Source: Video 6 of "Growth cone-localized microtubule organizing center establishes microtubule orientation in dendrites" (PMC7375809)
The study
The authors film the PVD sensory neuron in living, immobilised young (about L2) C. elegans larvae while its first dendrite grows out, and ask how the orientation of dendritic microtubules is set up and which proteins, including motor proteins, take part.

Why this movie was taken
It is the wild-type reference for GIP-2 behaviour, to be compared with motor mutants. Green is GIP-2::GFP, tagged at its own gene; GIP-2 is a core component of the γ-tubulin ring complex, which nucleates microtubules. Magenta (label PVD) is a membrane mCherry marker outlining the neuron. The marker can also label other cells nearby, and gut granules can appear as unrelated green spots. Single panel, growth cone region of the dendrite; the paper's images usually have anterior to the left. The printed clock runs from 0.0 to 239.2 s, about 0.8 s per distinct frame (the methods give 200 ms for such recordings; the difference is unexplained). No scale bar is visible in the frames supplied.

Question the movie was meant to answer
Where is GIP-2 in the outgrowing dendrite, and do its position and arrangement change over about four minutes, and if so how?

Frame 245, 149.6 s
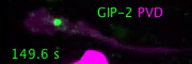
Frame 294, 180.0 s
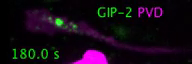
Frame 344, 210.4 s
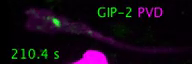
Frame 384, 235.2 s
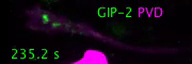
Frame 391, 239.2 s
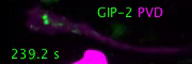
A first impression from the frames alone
A GIP-2 body runs up the shaft into the rear of the cluster, and within seconds the cluster divides and its front half advances. A shaft punctum starts after a pause, covers more than three focus widths in about 5 s and is no longer separate once it reaches the cluster's rear by 219.2 s. By 222.4 s the cluster has two strong foci, and the front one then gains about a focus width while the rear one stays. The tip pool therefore appears to receive material from the shaft. The order raises the possibility that an arrival changes the pool's motor balance or links and so triggers its division. It is a single case, and the cluster had already begun opening at 214.4 s, so cause is a guess.

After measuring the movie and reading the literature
Shaft particle joins nucleation cluster already opening
In one recording, a small particle of a microtubule-starting protein runs about 3 micrometres up a growing worm dendrite to the back of the main cluster, but the cluster had already begun to open and move forward, so the run did not start the split.

A growing PVD dendrite keeps its microtubule nucleators in a cluster behind the growth cone. The first reader saw a GIP-2 body run from the shaft into the cluster's rear, then division and advance of the front half, and wondered whether one caused the other.

Limits first. There is one resolved arrival, in one wild-type cell. No motor or microtubule marker is present, so mechanism is untested, and no second wild-type GIP-2 movie exists in the paper.

The run is real. With repeats removed, the kymograph shows one continuous, accelerating line. The body creeps until about 214 s, then covers about 26 pixels in 4.8 s, five to six times its width, and touches the rear edge at 219.2 s. Using the published scale bar that is near 3 micrometres in total (inferred). Joining is likely but unproven: the light it would add is close to the cluster's own fluctuation. Of three inward runs I could follow, only this one reaches the cluster; one stops short and one is lost. Rearward runs also occur, so traffic is two-way.

The division is real but began earlier. Two foci and a front bud were present at 213.6 s, and light in the front half more than doubled before arrival. Forward motion began at about 215.8 s and kept the same rate across arrival. Against 142 window positions of this movie, the arrival is ordinary in slope, spread and total light, while the same measures pick out the openings at 197.6 and 212.8 s. A bud had separated at 204.8-207.2 s without a resolved arrival. Two results go against my reading: the advance quickens about 6 s after arrival, so a delayed effect remains possible, and total light rises at 212.8 s, so the opening is not pure redistribution.

The paper explains most of this. Its Fig 4F seems to be this cell, and its plot ends the static phase at about 197 s. It describes dispersal and aggregation cycles, kinesin-1 advance and dynein gathering, and its model draws a body on the shaft side moving inward. Figs 2 and 5 add nothing on single shaft runs. The text read does not report a shaft body travelling this far; a faint arc in its kymograph may be this run.

What is left is one measured example of shaft-side recovery, a new case of a known kind. The near-coincidence of the run's start with the opening could reflect a shared switch, but one event cannot show that.

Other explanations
1. Arrival starts the division. Against: opening began about 6 s earlier; no change at arrival (slope, spread, total all ordinary); a bud had separated fully at 204.8-207.2 s with no resolved arrival. For: two strong foci 3 s after arrival; faster motion 6 s after. As trigger about 3%; as a late contributor to the faster advance about 10%, untested.

2. Common cause: a local change in motors or microtubules releases both the shaft body and the cluster. For: runner acceleration (213.6-215 s) and opening (212.8-214.4 s) nearly coincide. Against: 1 coincidence; openings at about 123, 182, 190 and 197-207 s have no such run. About 10%.

3. The runner passes over or under, or stops beside, the cluster. No spot emerges ahead, but the expected added signal (about 1,000) is close to the SD of steps (846), so the total cannot tell. About 15%, for the joining question only.

4. Identity swap at the neck spot: 5-10%.

5. Drift, repeats, saturation: rejected, below 2%. A brief focus change at 212.8 s could contribute to the signal rise, but not to the run or to separate foci.

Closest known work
Nearest: PMC7375809 (source, opened). Same: dispersal-and-advance cycles, dynein re-clustering, a model with a shaft-side endosome moving to the cluster. Left as new: one measured run from about 3 um back in the shaft, and the timing showing that opening precedes arrival.

PMC9714909 (opened, keyword passages): same neuron, dynamic GIP-2 puncta and RAB-11 MTOC vesicles in the distal dendrite, cluster width in noca-2 and ptrn-1. The passages read do not analyse joining or arrival-linked division.

PMC9307276 (search abstract only): dynein transport and self-clustering of pericentriolar material into one compact MTOC, in cells lacking centrioles.

PMC10662051 (search abstract only): vesicles with opposing motors run, pause and reverse without regulators.

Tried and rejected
- Automatic run detector: found the known run but gave 22 forward and 22 rearward hits at the strictest threshold and double-counted static spots. Rejected, so no arrival rate is claimed.
- Rearward runs exist: about 90-98 s and 190-200 s in the kymographs. Shaft traffic is therefore two-way, which goes against a simple one-way feeding account.
- Total-signal step as proof of joining: +214 against SD 846; not decisive.
- 184 s candidate: lost short of the cluster; the front bud was bright before it, at 182.4 s, and slope and spread changes after it are ordinary.
- 137 s candidate: stops short.
- Video 8 (dhc-1): repeated splits, e.g. 50-95 s, without a visible incoming shaft run; a mutant, only suggestive.
- Video 7 (unc-116): soma cluster and abrupt image change at about 170-225 s; uninformative.

